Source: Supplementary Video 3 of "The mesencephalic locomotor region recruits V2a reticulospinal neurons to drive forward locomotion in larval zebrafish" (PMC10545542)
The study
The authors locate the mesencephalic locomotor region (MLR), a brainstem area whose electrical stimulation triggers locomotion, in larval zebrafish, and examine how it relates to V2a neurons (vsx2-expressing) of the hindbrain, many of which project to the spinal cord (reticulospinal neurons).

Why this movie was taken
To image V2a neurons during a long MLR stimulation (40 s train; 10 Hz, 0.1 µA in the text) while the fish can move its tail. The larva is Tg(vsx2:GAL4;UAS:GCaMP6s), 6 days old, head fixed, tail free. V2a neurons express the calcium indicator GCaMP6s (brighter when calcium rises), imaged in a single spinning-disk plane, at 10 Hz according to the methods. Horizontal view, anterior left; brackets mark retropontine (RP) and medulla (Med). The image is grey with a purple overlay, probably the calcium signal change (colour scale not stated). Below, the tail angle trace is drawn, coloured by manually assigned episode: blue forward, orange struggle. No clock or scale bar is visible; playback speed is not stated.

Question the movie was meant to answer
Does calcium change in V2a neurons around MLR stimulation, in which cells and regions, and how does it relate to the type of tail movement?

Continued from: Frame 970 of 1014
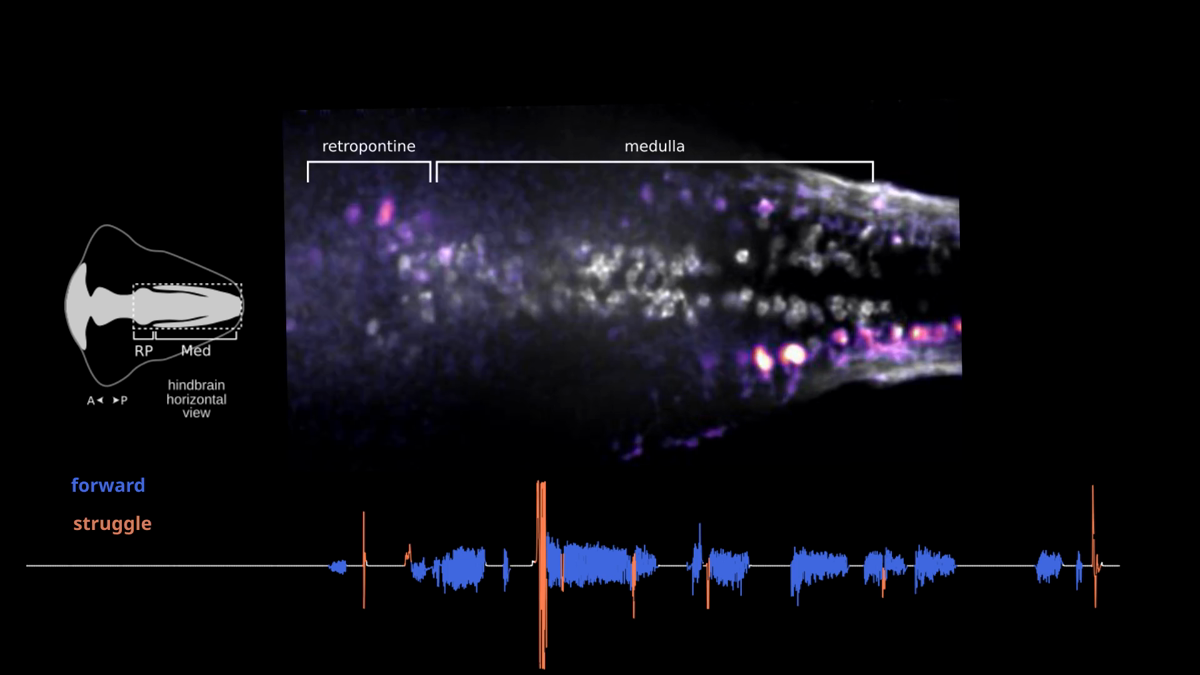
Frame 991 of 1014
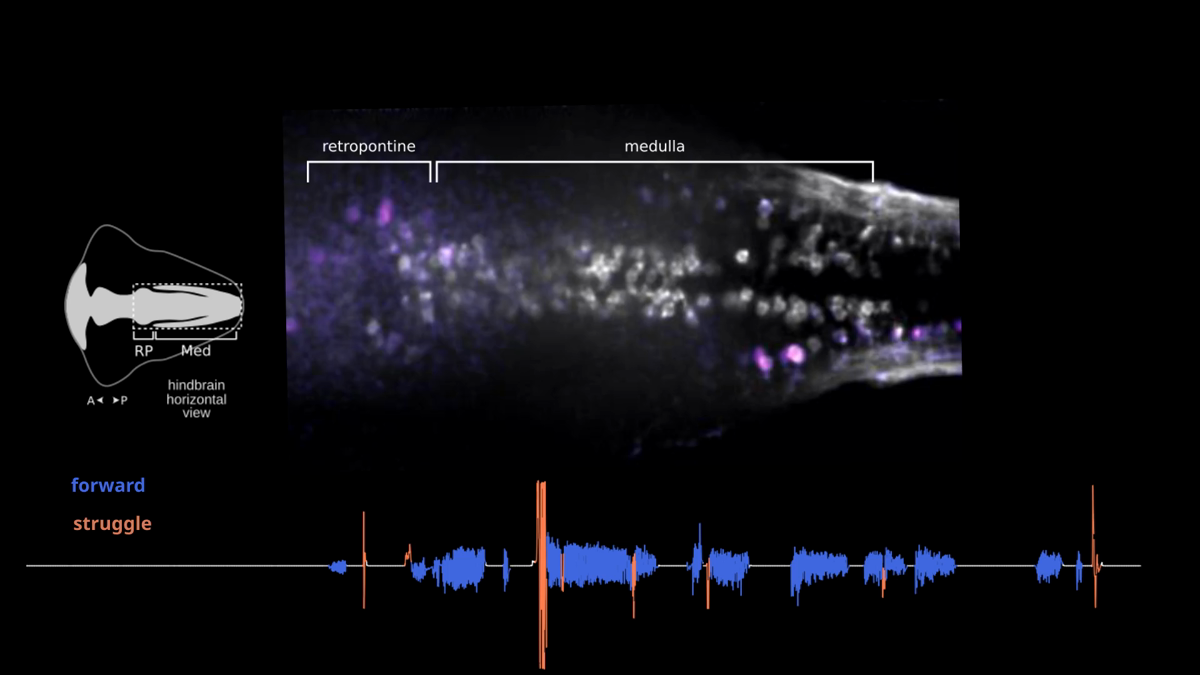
The struggle-linked V2a pool is returning toward baseline while the tail stays still. Opposite the row, the two large lateral somata lose their strongest marking steadily in place, and the merged caudal group shrinks faster, breaking up into separate small spots. The weaker row-side lateral cells fade too. With no new movement, this gradual fall probably reflects calcium clearance and GCaMP unbinding after the burst; the large somata outlast their neighbours perhaps because they fired more or clear calcium more slowly.

The medial forward-swimming pool stays unmarked, as expected without swimming. The brightest retropontine soma now dims as well, while diffuse signal around it fluctuates, so its earlier rise was probably a real, delayed transient rather than focus alone. The rostral medullary cell near the midline remains marked with less change.

Signal over the labelled structure at the lateral margin fades slowly alongside the somata, which fits calcium clearance in expressing cells or processes there.

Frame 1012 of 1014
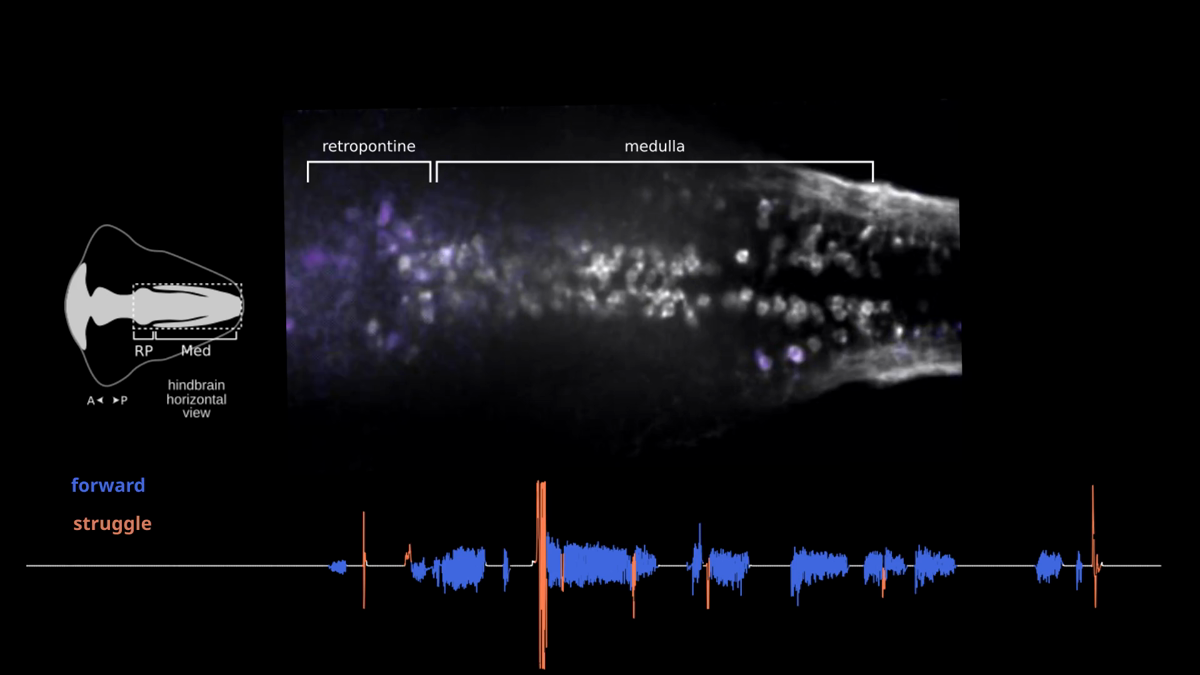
The struggle-linked V2a pool has almost returned to baseline, and no new recruitment follows while the tail stays still. Opposite the row, the two large lateral somata keep dimming in place but remain weakly marked, while the smaller caudal spots nearly vanish. This fits continued calcium clearance, with the cells that were brightest simply taking longest. The medial forward-swimming pool stays unmarked, so at rest neither movement-linked pool shows new calcium entry.

The rostral end recovers less completely. The brightest retropontine soma and the rostral medullary cell near the midline dim, yet both remain marked amid fluctuating diffuse signal that was absent at the start. Low-level activity without movement is possible, but out-of-focus signal or a lasting focus shift could also explain it. Signal at the lateral margin has largely faded.

Across this recording, medial caudal cells followed sustained swimming and lateral cells mainly strong struggles. One retropontine pair was active around the three largest struggles, while others nearer the midline rose in pauses and later swimming. Because stimulation is unmarked, MLR drive to these pools remains an inference.

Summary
V2a neurons are excitatory hindbrain cells, and many carry brainstem commands to the spinal circuits that produce alternating tail bends. No clock is shown, so times are frame numbers; the calcium image changes about every 2.5 frames, so at the stated 10 Hz the movie would span about 40 s. The population starts at baseline with the tail still (frame 1). Caudal medullary cells near the midline then become active on both sides with forward swimming (130–253). A lateral row brightens on one side (334), and a large struggle marks lateral cells on both sides (340–349). As swimming resumes, the lateral cells lose calcium while the medial pool reactivates and holds its signal (376–445), probably through continued spiking. The medial pool then fades in pauses and returns with swimming (466–829), while weaker one-sided struggles briefly mark the row side only (445, 556). A last strong struggle recruits lateral cells mainly on the other side (943–946), and their calcium decays while the tail stays still (970–1012). GCaMP6s reports these episodes but not individual beats.

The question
The movie answers this partly. V2a calcium clearly changes, in selected cells. Medial caudal medullary cells follow sustained forward swimming (253, 445, 571) and fade in pauses (700, 829). Lateral medullary cells respond to two strong struggles (343–349, 943–946) and, on the row's side, to two weaker ones (445, 556), but hardly to the first large one. Their rise at 334, with the tail nearly still, means the link is not exclusive. This split fits earlier zebrafish work, in which lateral, early-born caudal V2a cells join powerful movements and medial, later-born ones weak swimming (PMC6449084). One retropontine pair was active around all three largest struggles, rising before the first and mostly after the last (253, 349, 970); other retropontine cells, nearer the midline, rose in a pause and later swimming (556–829). The link to MLR stimulation stays open: stimulus timing is not marked, and this is one fish and one plane. The grey anatomy is a fixed reference, so displacement shows as overlay lying off the cells; it hides the medial cells during the large struggle (340–343) and makes the lateral bands and haze unreliable.

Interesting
Lateral V2a cells on one side brightened before the large struggle, with the tail nearly still (334), and row cells led the last struggle by an image or two (943). This could be preparatory or subthreshold drive. I am fairly sure of the first rise, less of the second lead, which is near the imaging limit. Voltage imaging or patch recording with marked stimuli would test it, as would silencing these cells.

Side of recruitment went with bend direction: two one-sided struggles marked only the row (445, 556), the last, with its larger swing the opposite way, marked mainly the other side (946), and the two-way struggle marked both (349). Lateral V2a cells might bias bend direction. My confidence is moderate to low, with four events and row cells also active before the two-way struggle. Many struggles could be compared, with activation or ablation on one side.

The same retropontine pair rose around all three large struggles, yet before the first and with the tail almost still after the last (970). This could reflect persistent state, sensory feedback or late stimulus drive. I am fairly sure of the transients, unsure of their cause. Repeating the stimulus in paralysed fish, with volumetric imaging, would remove movement feedback and control for focus.

